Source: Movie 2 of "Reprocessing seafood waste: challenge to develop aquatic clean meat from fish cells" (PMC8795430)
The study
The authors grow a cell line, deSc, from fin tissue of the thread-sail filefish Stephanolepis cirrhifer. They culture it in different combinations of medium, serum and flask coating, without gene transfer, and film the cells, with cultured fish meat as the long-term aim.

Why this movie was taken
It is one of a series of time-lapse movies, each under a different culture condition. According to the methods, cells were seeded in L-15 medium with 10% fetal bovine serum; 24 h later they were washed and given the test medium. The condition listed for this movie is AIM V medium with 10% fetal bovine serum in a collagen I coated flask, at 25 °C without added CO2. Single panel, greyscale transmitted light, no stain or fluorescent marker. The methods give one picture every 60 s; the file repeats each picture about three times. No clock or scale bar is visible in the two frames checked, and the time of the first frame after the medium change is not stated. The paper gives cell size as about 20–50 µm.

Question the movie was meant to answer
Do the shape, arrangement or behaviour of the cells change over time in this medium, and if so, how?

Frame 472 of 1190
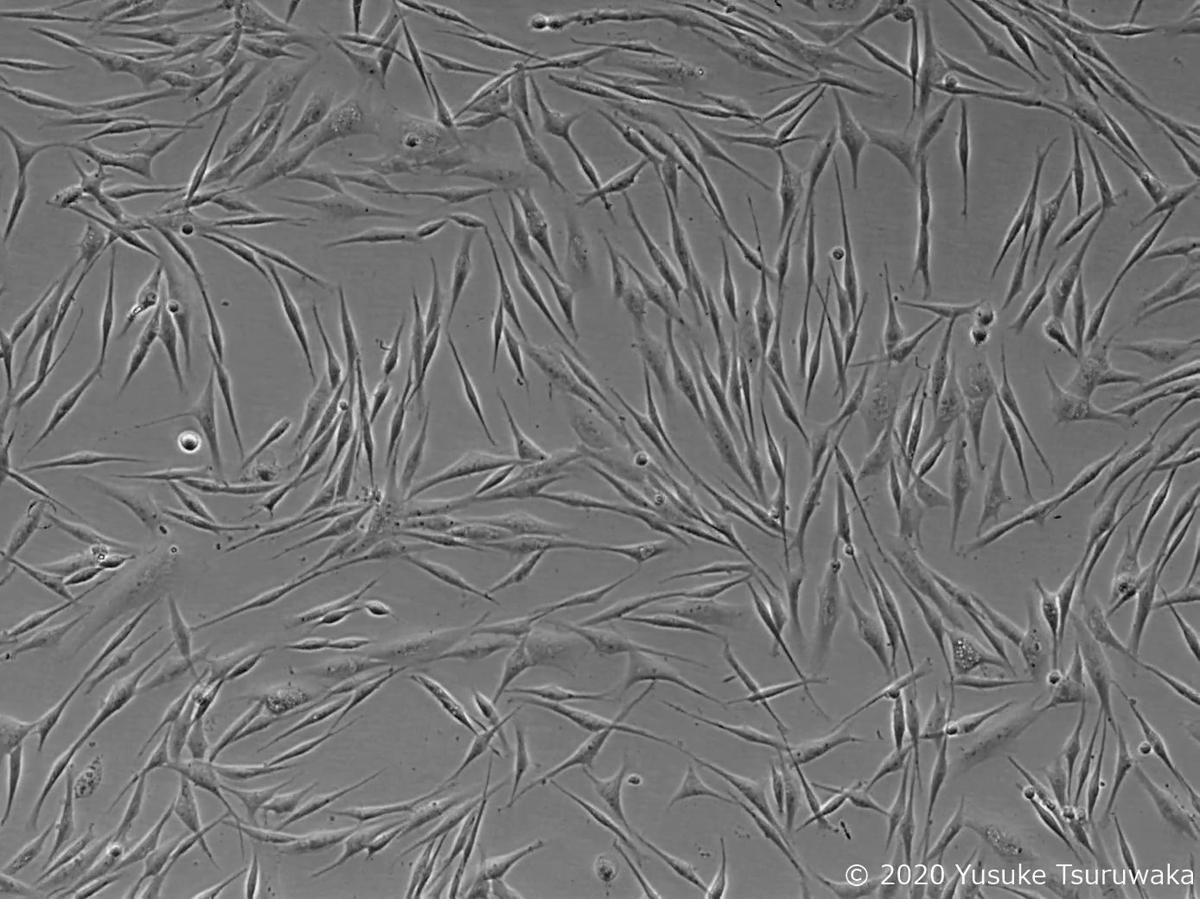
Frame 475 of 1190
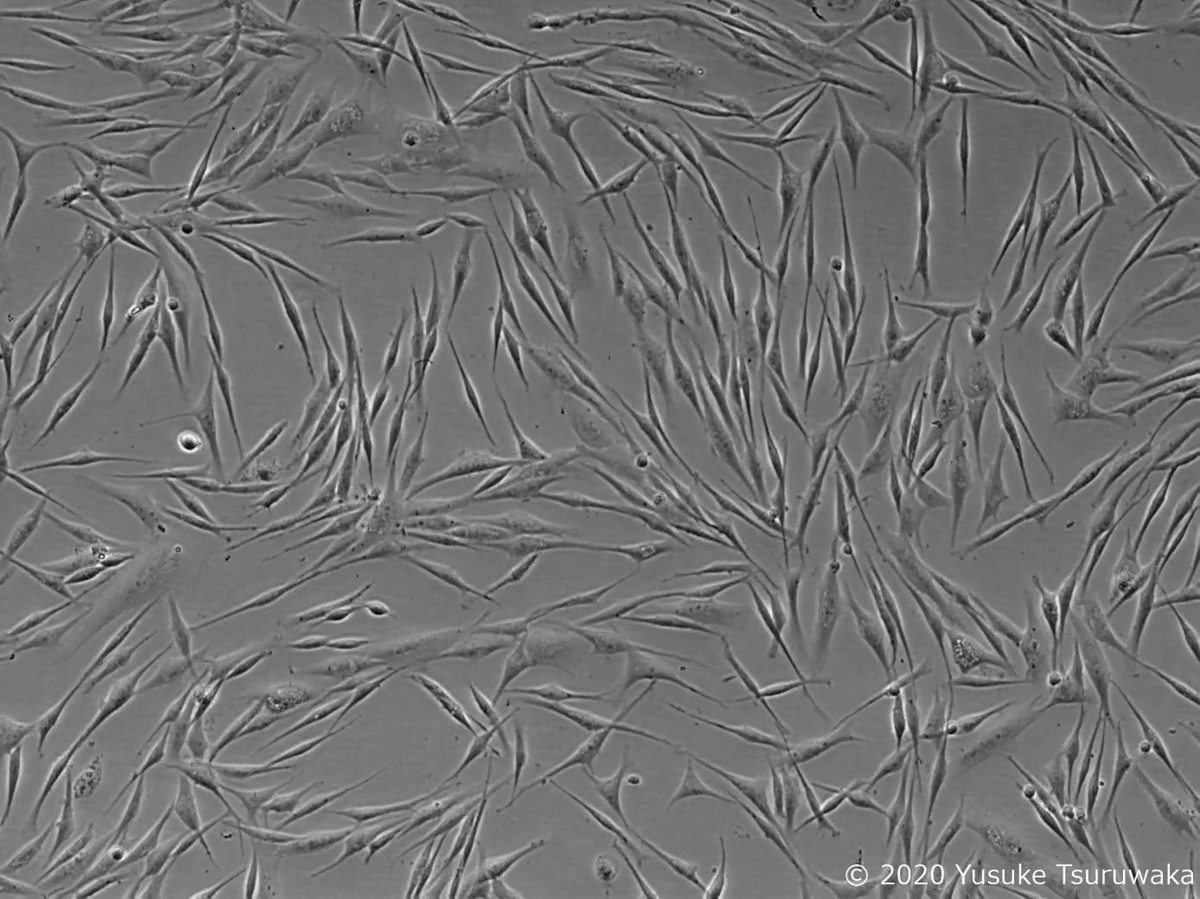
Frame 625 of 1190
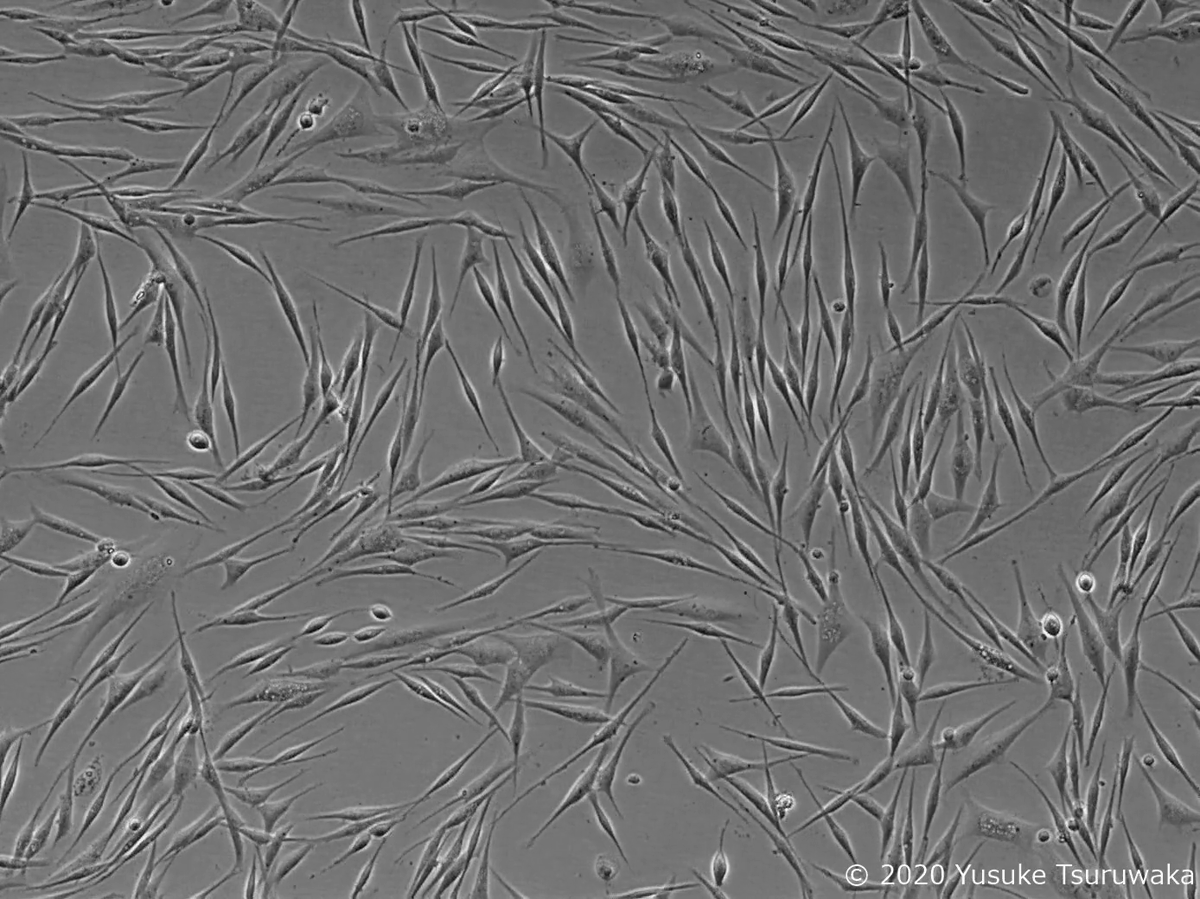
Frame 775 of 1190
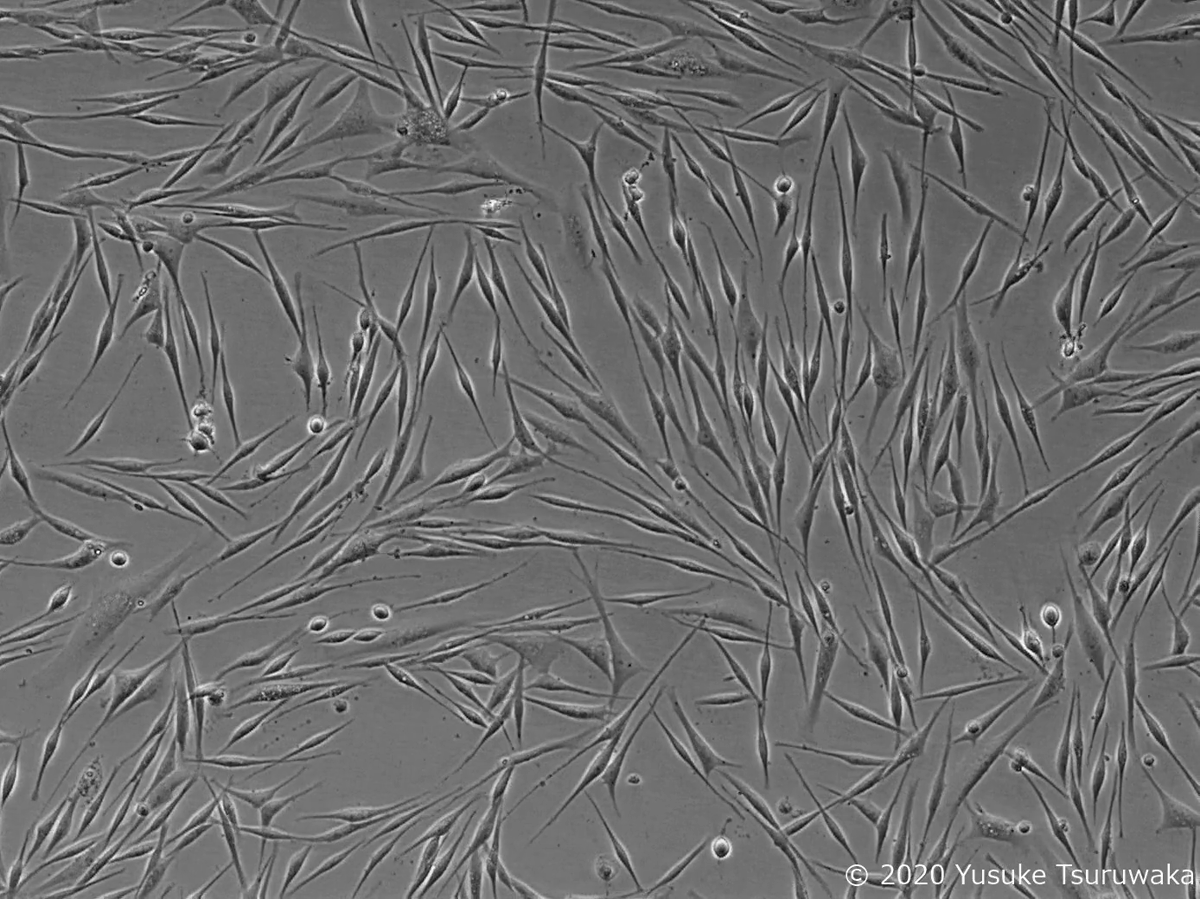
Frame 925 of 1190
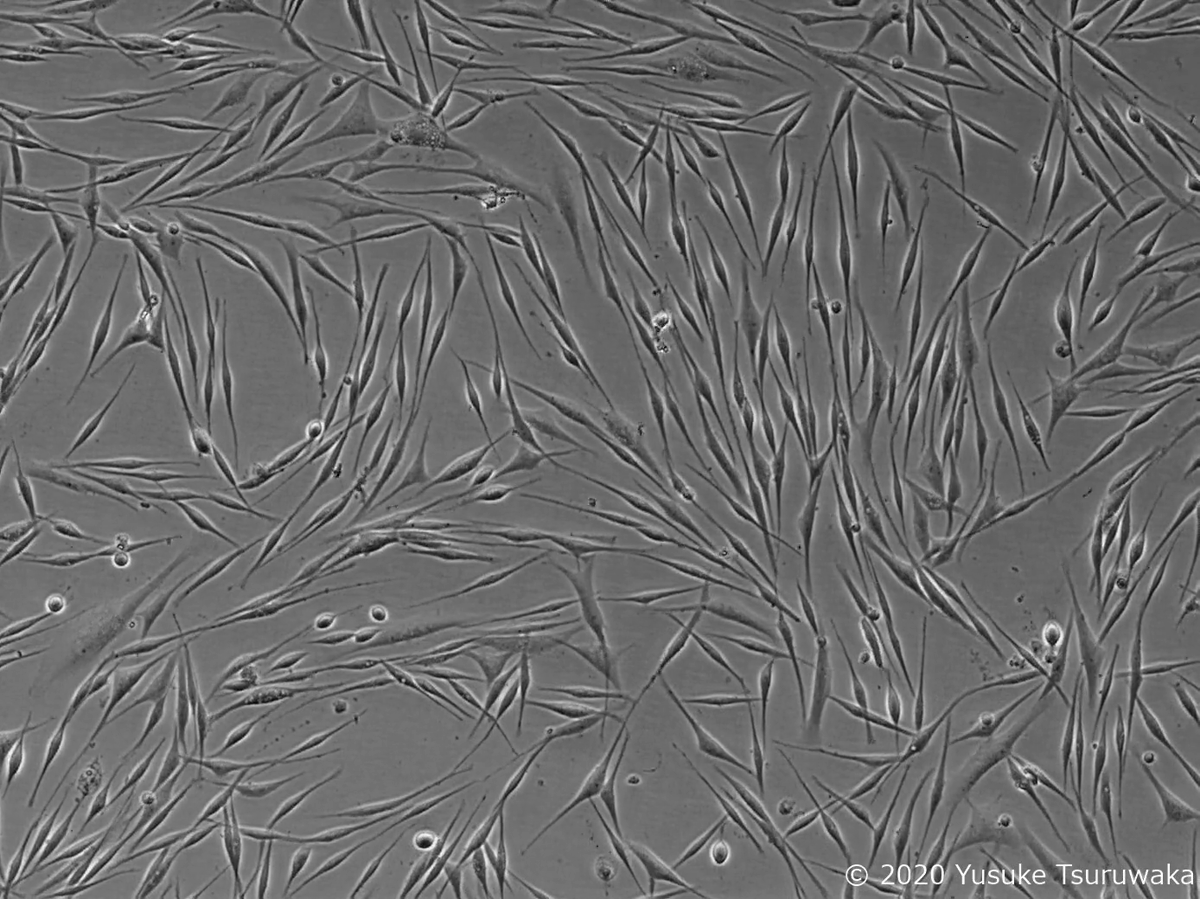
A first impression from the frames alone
Rounding changes from a brief mitotic step to a long-lasting state. Seen: early round cells usually cleave and re-spread within tens of pictures. Later, cells stay round and nearly in place for hundreds of frames, so they accumulate while cleavages fall (notes count about 55 in frames 1-300 and 4 after 900). Some lose refractility, at least one re-elongates without cleaving, and others remain to the end. Inference: the culture may be losing the ability to complete mitosis or re-adhere, as well as entering mitosis less often. Prolonged checkpoint arrest, slippage, non-mitotic rounding under stress and quiet death all fit. A simple orderly exit from the cell cycle toward muscle predicts fewer round cells, not a growing stock of persistent ones.

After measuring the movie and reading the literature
Late round fish cells mostly retract, not divide
As fish fin cells thin into spindles in a muscle-inducing medium, divisions become rarer and a small number of long-lasting round cells appears; in 11 such cells followed closely none divided while rounding, and most look like cells slowly pulling in rather than stuck in division, although two other cells did try to divide and failed.

What cannot be shown comes first: there is no DNA, tubulin or death label and only one movie of this condition, so cell-cycle state and cause are untested, and the cells followed closely were chosen by hand.

The first reader's observation holds. Early bright round cells nearly all divide: all but about 6 of 63 events before frame 450 cleave by eye, typically rounding, cleaving and re-spreading within about 40 frames. Of 54 later events, repeats included, about 12 cleave and about 14 bleb and break up; the rest are persistent, slow or false hits. A census of stationary ring-like objects rises from 0-3 before frame 501 to 8-13 at frames 741-1021. Later counts are unsafe because the image brightness jumps.

The reading, a loss of ability to finish mitosis, explains part of this. I followed onset in eight-frame steps for 13 cells. One strip missed its cell. One cell proved to be an ordinary division, so my own list contained an error. Of the remaining 11, none cleaved or shed fragments in the window; about 8 shortened gradually through a teardrop shape, but about 3 rounded as fast as some dividing cells. Seven of nine measured persistent cells are smaller than every measured early dividing cell; two are as large. At least two regain an elongated shape without dividing. Retraction of interphase cells fits best, at about 65%. Not dividing is also what mitotic arrest predicts, so arrest remains open for the fast or large ones.

Failed division does occur: two cells round quickly, make an abortive furrow or bleb, and re-spread as single cells. Successful late division occurs too, though one of two daughters in that case re-spread slowly. One early cell also rounded and re-spread without cleaving, so this is not purely a late behaviour.

The growth-medium movie shows 0-1 persistent refractile cells after frame 221; hits in the adipocyte movie are mostly droplet-filled cells. Three further movies are not comparable.

The paper's text passages, Fig. 2b and supplement describe muscle-like elongation and give no rounding data. Interphase rounding with retraction fibres and retained ability to re-spread is known from HeLa cells after enzymatic detachment (PMC10165398). What remains new is a spontaneous, prolonged example in a fish line. It is of modest interest: round cells here should not simply be counted as mitotic. A live DNA label would decide between retraction and arrest.

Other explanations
Mitotic arrest, slippage or failed cytokinesis as the main source: about 17%. As a minority it is seen: 2 cells. (195,430) rounds at 441-457, abortive furrow or fragment shedding at 481-489, stays one cell and partly re-spreads. (426,846) rounds at 897-913, blebs at 953, re-spreads as one cell by 1041. Against about 12 late cleavages by eye. The 3 faster and 2 large persistent cells could be further cases.
Completed division with slow re-adhesion as the main source: about 5%. 1 case: one daughter from frame 1087 stays round to about 1151. Coarse backward strips show elongated precursors for most, but 40-60-frame steps could miss a division.
Quiet death as the main source: about 8%. About 14 of 54 late events bleb, and one round cell collapses dark; at least 2 persistent cells re-elongate, which dead cells do not.
Artefact: about 5% for the rise in stock; relevant to all counts after frame 1050.

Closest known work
Nearest opened, PMC10165398 (passages): interphase HeLa cells partly losing adhesion round up through ROCK and actomyosin, leave retraction fibres, resemble mitotic cells, stay viable and can re-spread. Same: mitosis-like rounding with trailing threads and possible re-spreading. Differs: enzyme-forced, about 15 min, human cells, labelled mechanism. What is left as new: spontaneous, prolonged, sometimes reversible rounding in a fish fin line under a muscle-like condition, in one movie, mechanism unknown.
Not opened, search abstracts only: PMC7614879 (mitotic rounding and re-spreading under Ras); PMC12191693 (fish fin cells for cultured meat); PMC4047485 (scorpionfish fin line). Slippage literature was not searched specifically.

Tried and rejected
Bright-area detector caught gaps between spindles; first ring detector also; one full-resolution run gave no output. Automatic durations broke when cells changed shape or hopped to neighbours, giving impossible values such as 620 frames; not used. One onset strip missed its cell and one 'persistent' cell was reclassified as a division. My earlier statement that persistent cells round over 50-200 frames was too broad: about 3 of 11 are faster. Frames were not converted to hours: no near-identical neighbours at 2-frame spacing, and at three frames per minute a 24-frame round phase would be about 8 min, which seems too fast for fish mitosis at 25 C (inference).

